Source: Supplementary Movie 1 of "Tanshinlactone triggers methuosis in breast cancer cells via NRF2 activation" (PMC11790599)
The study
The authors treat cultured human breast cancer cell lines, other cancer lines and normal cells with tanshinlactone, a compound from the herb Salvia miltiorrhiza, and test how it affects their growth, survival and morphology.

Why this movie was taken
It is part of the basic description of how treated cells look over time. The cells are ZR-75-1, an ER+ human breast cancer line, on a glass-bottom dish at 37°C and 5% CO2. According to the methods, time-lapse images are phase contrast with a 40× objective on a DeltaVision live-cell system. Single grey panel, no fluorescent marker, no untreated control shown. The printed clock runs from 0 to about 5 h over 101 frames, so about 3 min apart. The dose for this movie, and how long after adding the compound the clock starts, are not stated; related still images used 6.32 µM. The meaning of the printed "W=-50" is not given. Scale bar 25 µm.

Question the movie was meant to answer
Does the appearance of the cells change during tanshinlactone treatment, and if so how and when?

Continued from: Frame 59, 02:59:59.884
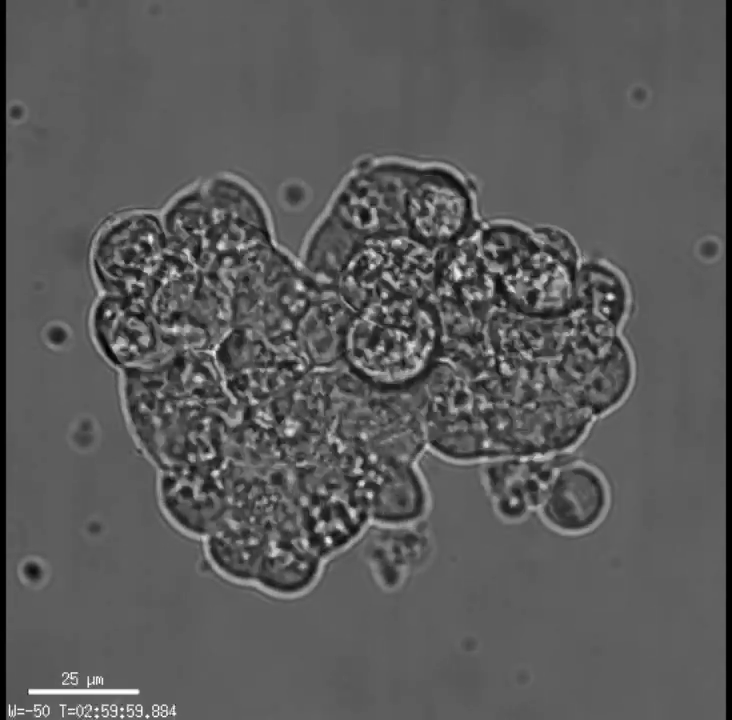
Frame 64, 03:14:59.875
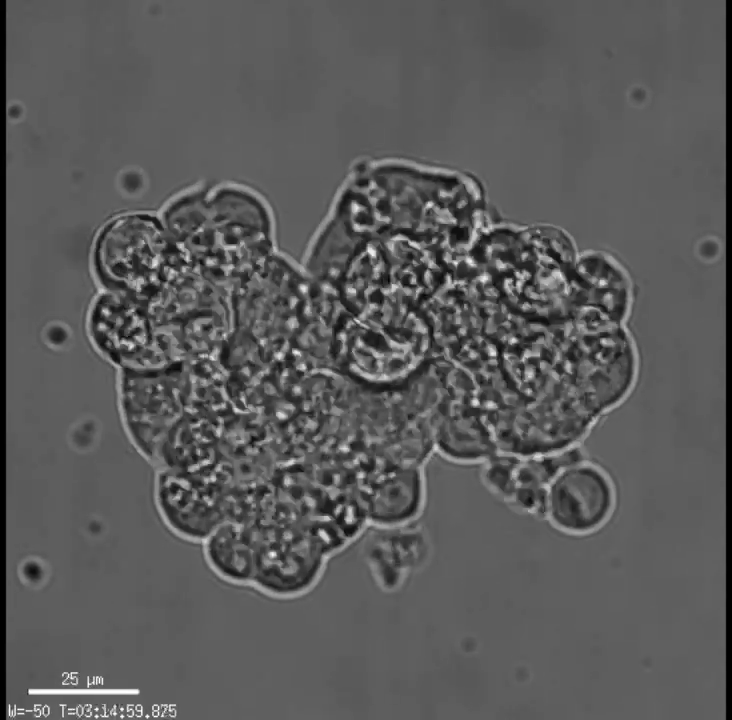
The cells are still contracting and deforming one another, but rounding comes and goes rather than simply building up. The upper-margin granular body has lost its round rim, leaving loose coarse vesicles and a small bulge at the nearby corner. It may have respread, merged in outline with its neighbour or broken down, though a focus shift could also hide it. The two mid-island bodies still press together, but the lower one now looks like a shallow bowl beneath a sharp, curved contact, as soft cells squeezed together would.

The bright branching seam is no longer distinct, so my reading of loosening contacts was too strong; it may have been a transient gap or fold. Even so, outer cells of that lobe bulge between deeper clefts, and one has a clear, organelle-poor cap, consistent with local blebbing or vesicles shifting inward. Coarse vesicles are more evenly spread through the island. The nearly shed bleb stays beside its fragments, and no rupture is visible. The intermediate steps were not captured.

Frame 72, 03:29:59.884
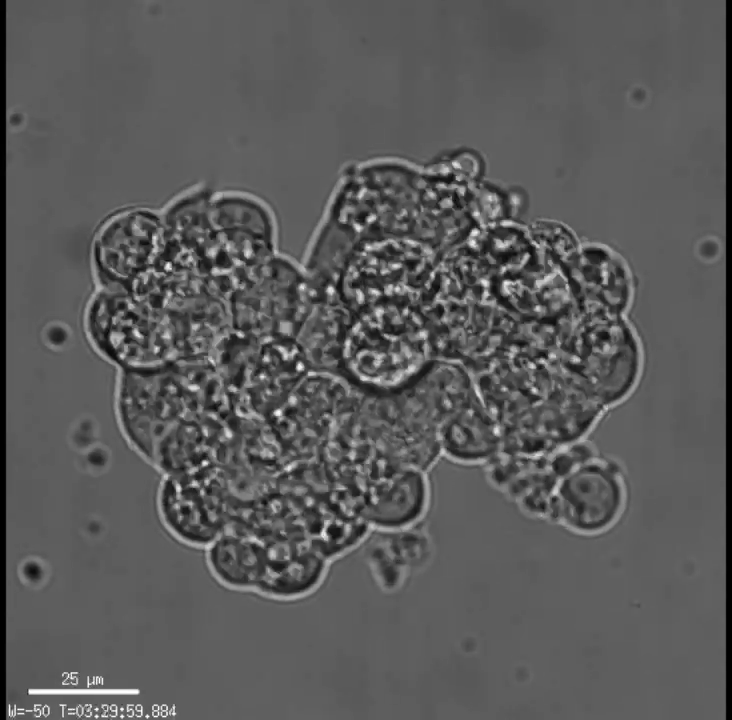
The cells keep blebbing at the surface and springing back into round shapes, while the island still holds together. At the upper margin, beside the cell that lost its round granular outline, a clear sphere about 6 µm wide and a knobbly cluster now project outward. Contraction is probably driving cytosol under poorly anchored membrane there, and the small bulge I noted may have been the start. Extruded fragments or early apoptotic blebbing could look similar.

The lower mid-island body has changed from a bowl back to a sphere about 19 µm wide, so its squeezing was reversible, as expected of a soft cell under cortical tension. The shoulder oval also has a sharp boundary again, and a smaller rimmed granular body has appeared toward the opposite lobe. A tapered bright seam now runs below the mid-island pair, so local strain on contacts remains plausible, though a fold or focus shift would also fit. The nearly shed bleb has slipped only about 2 µm along the margin beside its fragments and keeps its size, so it is probably still stuck or tethered. No rupture of an island cell is visible, and the order of these changes was not captured.

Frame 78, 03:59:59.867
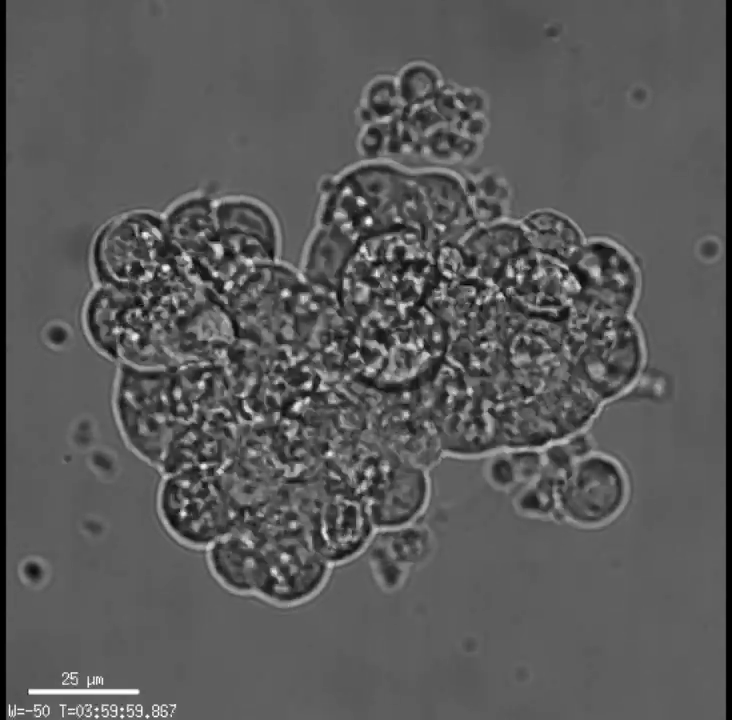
At least one cell appears to be breaking into membrane-bound fragments, and another is losing its border. By 3 h 45 min a grape-like cluster about 30 µm wide lies just outside the upper margin, where the clear sphere and knobbly cluster had projected; by 4 h its spheres are more distinct, up to about 9 µm across. This shifts me from reversible blebbing toward shedding or extrusion of a dying cell, probably apoptotic because the pieces look membrane-enclosed. Without a death marker that is unproven, and debris could have drifted in. The margin beneath is closed, and the upper cell's cytoplasm is less granular, consistent with losing vesicle-laden material.

In the bay where the lower lobe meets its neighbour, the firm bright margin of 3 h 30 min is broken by 3 h 45 min. By 4 h it is a frothy bulge without a heavy border, and a barely visible arc extends beyond it. A leaking cell would lose the dense cytoplasm that makes its edge bright, so early lytic swelling is plausible. The neighbouring rounded cell keeps its strong border.

The mid-island pair has enlarged to about 22 µm each, through swelling, spreading or focus. Most of the island remains joined.

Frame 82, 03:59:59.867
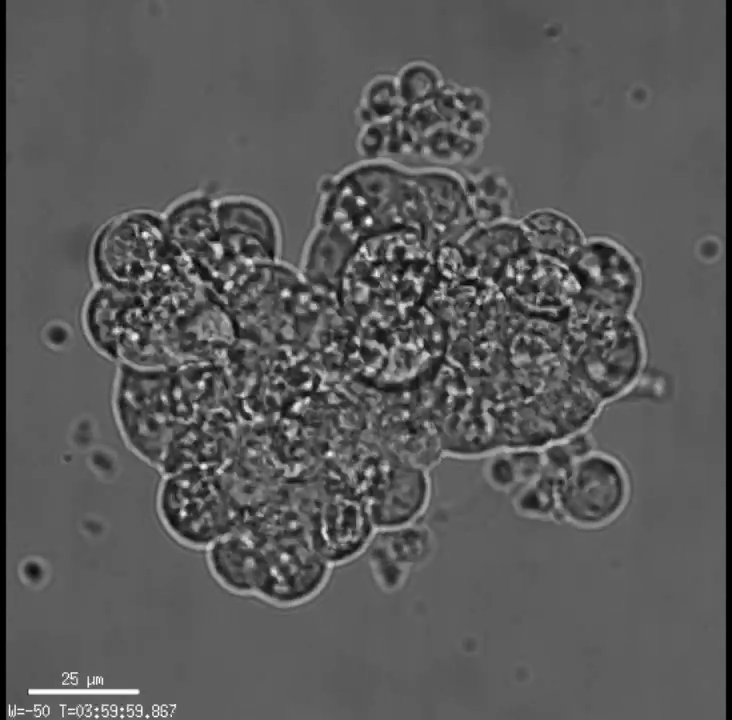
No biological time passes for the cells here: the clock stays at 03:59:59.867, and the grape-like cluster, the mid-island pair and the island's scalloped margin keep the same shape and place. The stillness is a held image, so it does not show that blebbing, vesicle movement or fragmentation has stopped.

My last note leaned too far toward apoptosis, because membrane-enclosed pieces could also be blebs shed by a living cell, and no nucleus can be followed into the cluster. Later time points could help: apoptotic fragments would probably stay compact and sharply bounded for a while, whereas pieces losing membrane integrity would swell, pale and lose contrast. The mid-island pair's larger outlines likewise cannot be assigned to swelling, spreading or focus from one moment. Swelling from failing ion and water balance would probably continue, while contraction of a healthy cortex could reverse it.

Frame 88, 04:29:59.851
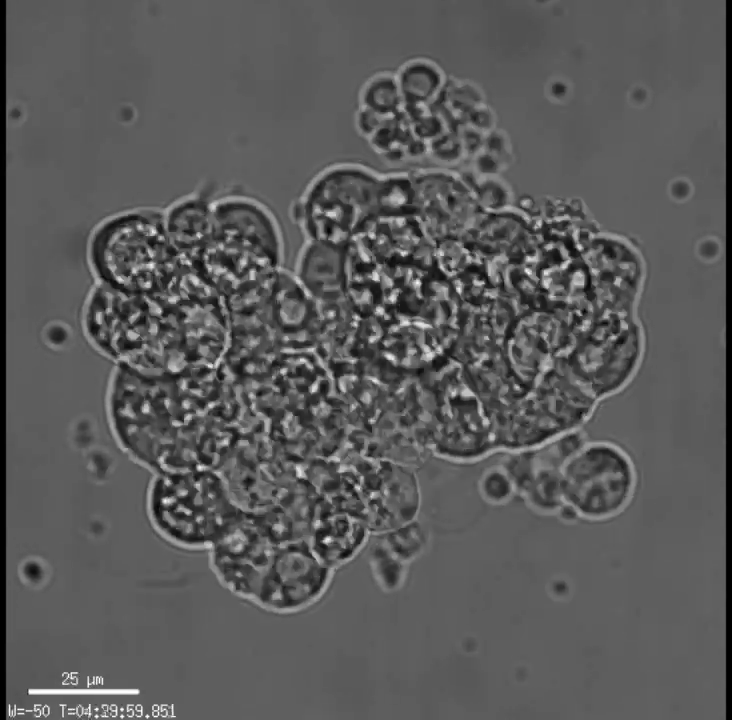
Two kinds of surface failure are now under way: fragmentation into small blebs, and lytic swelling that is spreading where the lobes meet. On the shoulder nearest the grape-like cluster, a marginal cell still had a smooth domed edge at 4 h 15 min; by 4 h 30 min a knobbly row of small blebs about 16 µm wide replaces it, as if its cortex detached at many points.

Where the lobes meet, the frothy, borderless patch remains, and beside it a very faint, thin-walled bubble roughly 17 to 20 µm across is clear at 4 h 15 min and still there at 4 h 30 min. The rounded cell next to it is failing too: its bright border thins and loses nearly half its contrast in these 30 minutes, while the far lobe's edge stays almost as strong. Water entering through failing ion control would dilute the cytoplasm this way, and the membrane is probably leaking, though the break itself was not captured.

The shed sphere and the grape-like pieces stay sharply bounded, so their membranes are probably intact. The lower mid-island body is squeezed into a bowl again. Below it the bright seam has become a small triangular gap, suggesting that contacts there are parting even though most cells remain joined.

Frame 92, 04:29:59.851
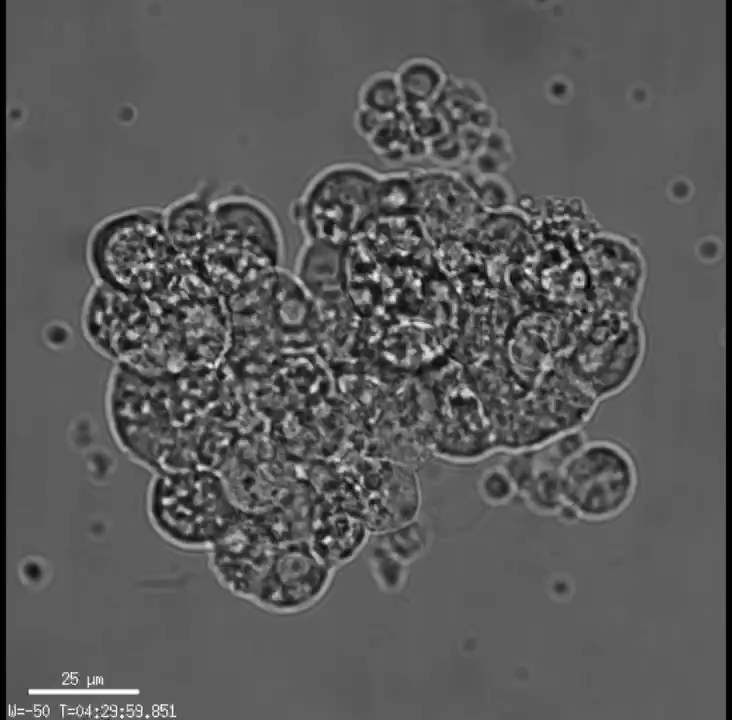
No biological time passes for the cells here: the clock stays at 04:29:59.851, and the knobbly shoulder blebs, the grape-like cluster and the joined lobes keep the same shape and place. The stillness is a held image, so it does not show that blebbing or swelling has paused.

The thin-walled bubble where the lobes meet stays traceable through the hold, even though image compression alters it slightly, and it was already there at 4 h 15 min. That makes it probably real membrane ballooned off its cortex rather than a picture artefact. One moment cannot show whether it is growing, holding or about to break. If the pale neighbouring cell is losing ion and water control, its border should keep fading and its vesicles might jostle freely as the cytoskeleton gives way. A cell with an intact membrane and working cortex could instead regain its bright, sharply bounded edge. The small shoulder blebs likewise could retract, or pinch off as fragments.

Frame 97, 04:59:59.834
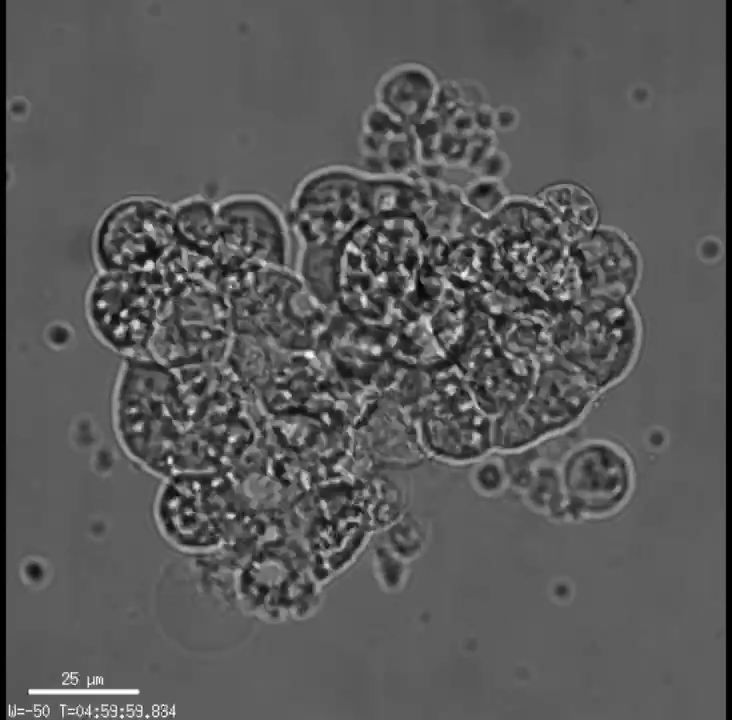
Lytic swelling has probably reached a second part of the island, even as others keep a working cortex. At the tip of the lower lobe, two adjoining marginal cells with firm bright borders at 4 h 30 min have ragged, fading edges by 4 h 45 min. By 5 h a very faint, thin-walled bubble about 22 µm across extends from one, whose body is now loose granules; the other shows coarse granules around a pale, possibly nuclear, centre. Loss of ion control would draw in water and balloon membrane off the cortex, diluting the contents. Lytic death in other cells likewise runs through persistent blebs and swelling to membrane rupture while the cell stays attached (PMC6994697).

Where the lobes meet, the pale cell has not recovered: its border is a thin wall around loose granules at 4 h 45 min and only a trace at 5 h, while the bubble beside it has faded. Its membrane has probably failed, though the break fell between time points.

The knobbly shoulder blebs have given way to a smooth, vesicle-filled sphere about 12 µm wide, so they probably merged or retracted there. The bright seam below the mid-island pair narrows to a slit and then branches to the free margin. Many cells remain sharply bounded and joined.

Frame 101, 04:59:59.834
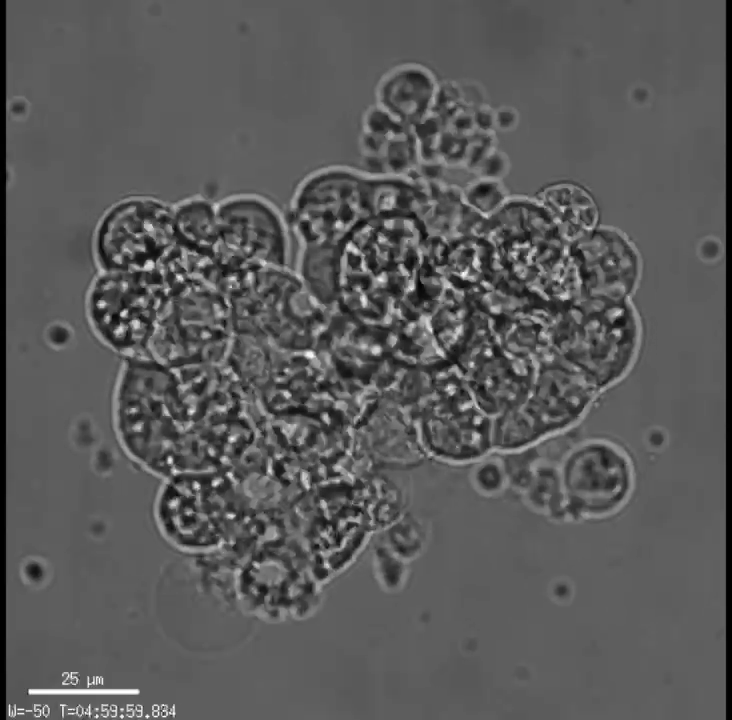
No biological time passes for the cells here: the clock stays at 04:59:59.834, and every vesicle, rounded cell and fragment keeps its place, so the stillness does not show that the cells have settled or died. The thin-walled bubble beside the lower tip stays traceable throughout the hold, as the earlier one where the lobes meet did through several time points, so both were probably real ballooned membrane. A still-visible outline means the tip cell's membrane may not yet have fully broken.

Across five hours, the cells went from a smooth, spread island to vesicle-crowded cytoplasm and a contracted footprint, then rounding and blebbing as the footprint grew again, and finally shed fragments and lytic-looking cells in two places, while many stayed joined. Disturbed membrane traffic followed by cortical and volume failure would link these. In methuosis, known from other work, phase-lucent vacuoles derived from macropinosomes fill the cell before it loses membrane integrity (PMC4329815). That order fits, but most profiles here are only about 1 to 3 µm and their origin is unmarked, so methuosis is neither established nor excluded. Without untreated cells, the movie cannot assign the changes to tanshinlactone.

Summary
ZR-75-1 cells form an island through cell-cell junctions, spread by gripping the dish, and keep their shape by balancing actomyosin tension, membrane traffic and water content. At clock zero the island was spread and smooth-edged, with mostly fine-grained cytoplasm. Vesicle-like profiles became clearly more numerous by 30 minutes, not 15, and kept gaining contrast until about 1 h 45 min, probably from swelling endosomes, lysosomes or other organelles. The footprint meanwhile shrank by about 15% by 1 h 15 min. It then grew again, by about 12% at 3 h, while cells rounded, so they were probably gaining volume. From 45 minutes clear marginal bulges appeared, most likely blebs; some refilled or retracted, and by 2 h 30 min one organelle-poor sphere had nearly pinched off. By 3 h 45 min a cluster of membrane-bound fragments lay beside the upper margin, shed by living or dying cells. From 3 h 45 min a cell where the lobes meet lost its border, and a thin-walled bubble ballooned beside it; its neighbour followed. By 5 h a second such bubble, about 22 µm wide, lay beside disintegrating cells at the lower tip. Most cells stayed joined, and damage was uneven.

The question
The movie answers partly. Cell appearance clearly changes: vesicles and contraction come first (30 minutes to about 1 h 15 min, with vesicle contrast rising until 1 h 45 min), blebbing and rounding overlap with them and continue (45 minutes to 3 h), and fragmentation and lytic swelling come last (3 h 45 min to 5 h). The time points at 0, 1 h 15 min, 2 h 30 min, 4 h 15 min and 5 h show this best. The authors' legend calls this extreme vacuolization followed by rupture. Vesicle crowding followed by lost borders and ballooned membrane agrees with that order, but the breaks themselves fall between images, of which there are only 21 distinct ones, 15 minutes apart. The movie cannot show that tanshinlactone is the cause, because there is no untreated control, and the unstated dose and time of addition leave true onset unknown. It follows one island without markers, so vesicle identity, mode of death and how many cells died also remain open.

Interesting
1. Vesicles spread before most rounding, and the island contracted before it expanded. Disturbed membrane traffic could precede cortical and volume failure. I am fairly sure of the order, though focus may add to the contrast, and unsure of the vesicles' identity or any causal link. Fluorescent dextran uptake with LAMP1 and Rab7 markers would test macropinosome or endolysosome origin; blocking uptake would test whether rounding depends on it, and confocal volume measurements would test swelling.

2. Granular spheres inside the island moved, flattened and became round again, notably the mid-island pair. They could be rounded cells, cells inside neighbours, or content-filled vacuoles. I moderately favour cells. Confocal stacks with nuclear, membrane and E-cadherin labels would decide.

3. Two membrane outcomes differ. The nearly shed sphere stayed sharply bounded at 14 to 16 µm from 2 h 30 min to 5 h, even as its inside became more granular. Thin, pale bubbles instead appeared beside cells that lost their bright borders, where the lobes meet and at the lower tip; a dense body at the island's edge had done the same between 30 and 45 minutes. One is probably sealed cytoplasm, the others membrane ballooning as volume control fails. I am confident of the contrast, less so of the cause. Imaging a membrane-impermeant DNA dye, annexin V and calcium, with osmotic protection, would test this.

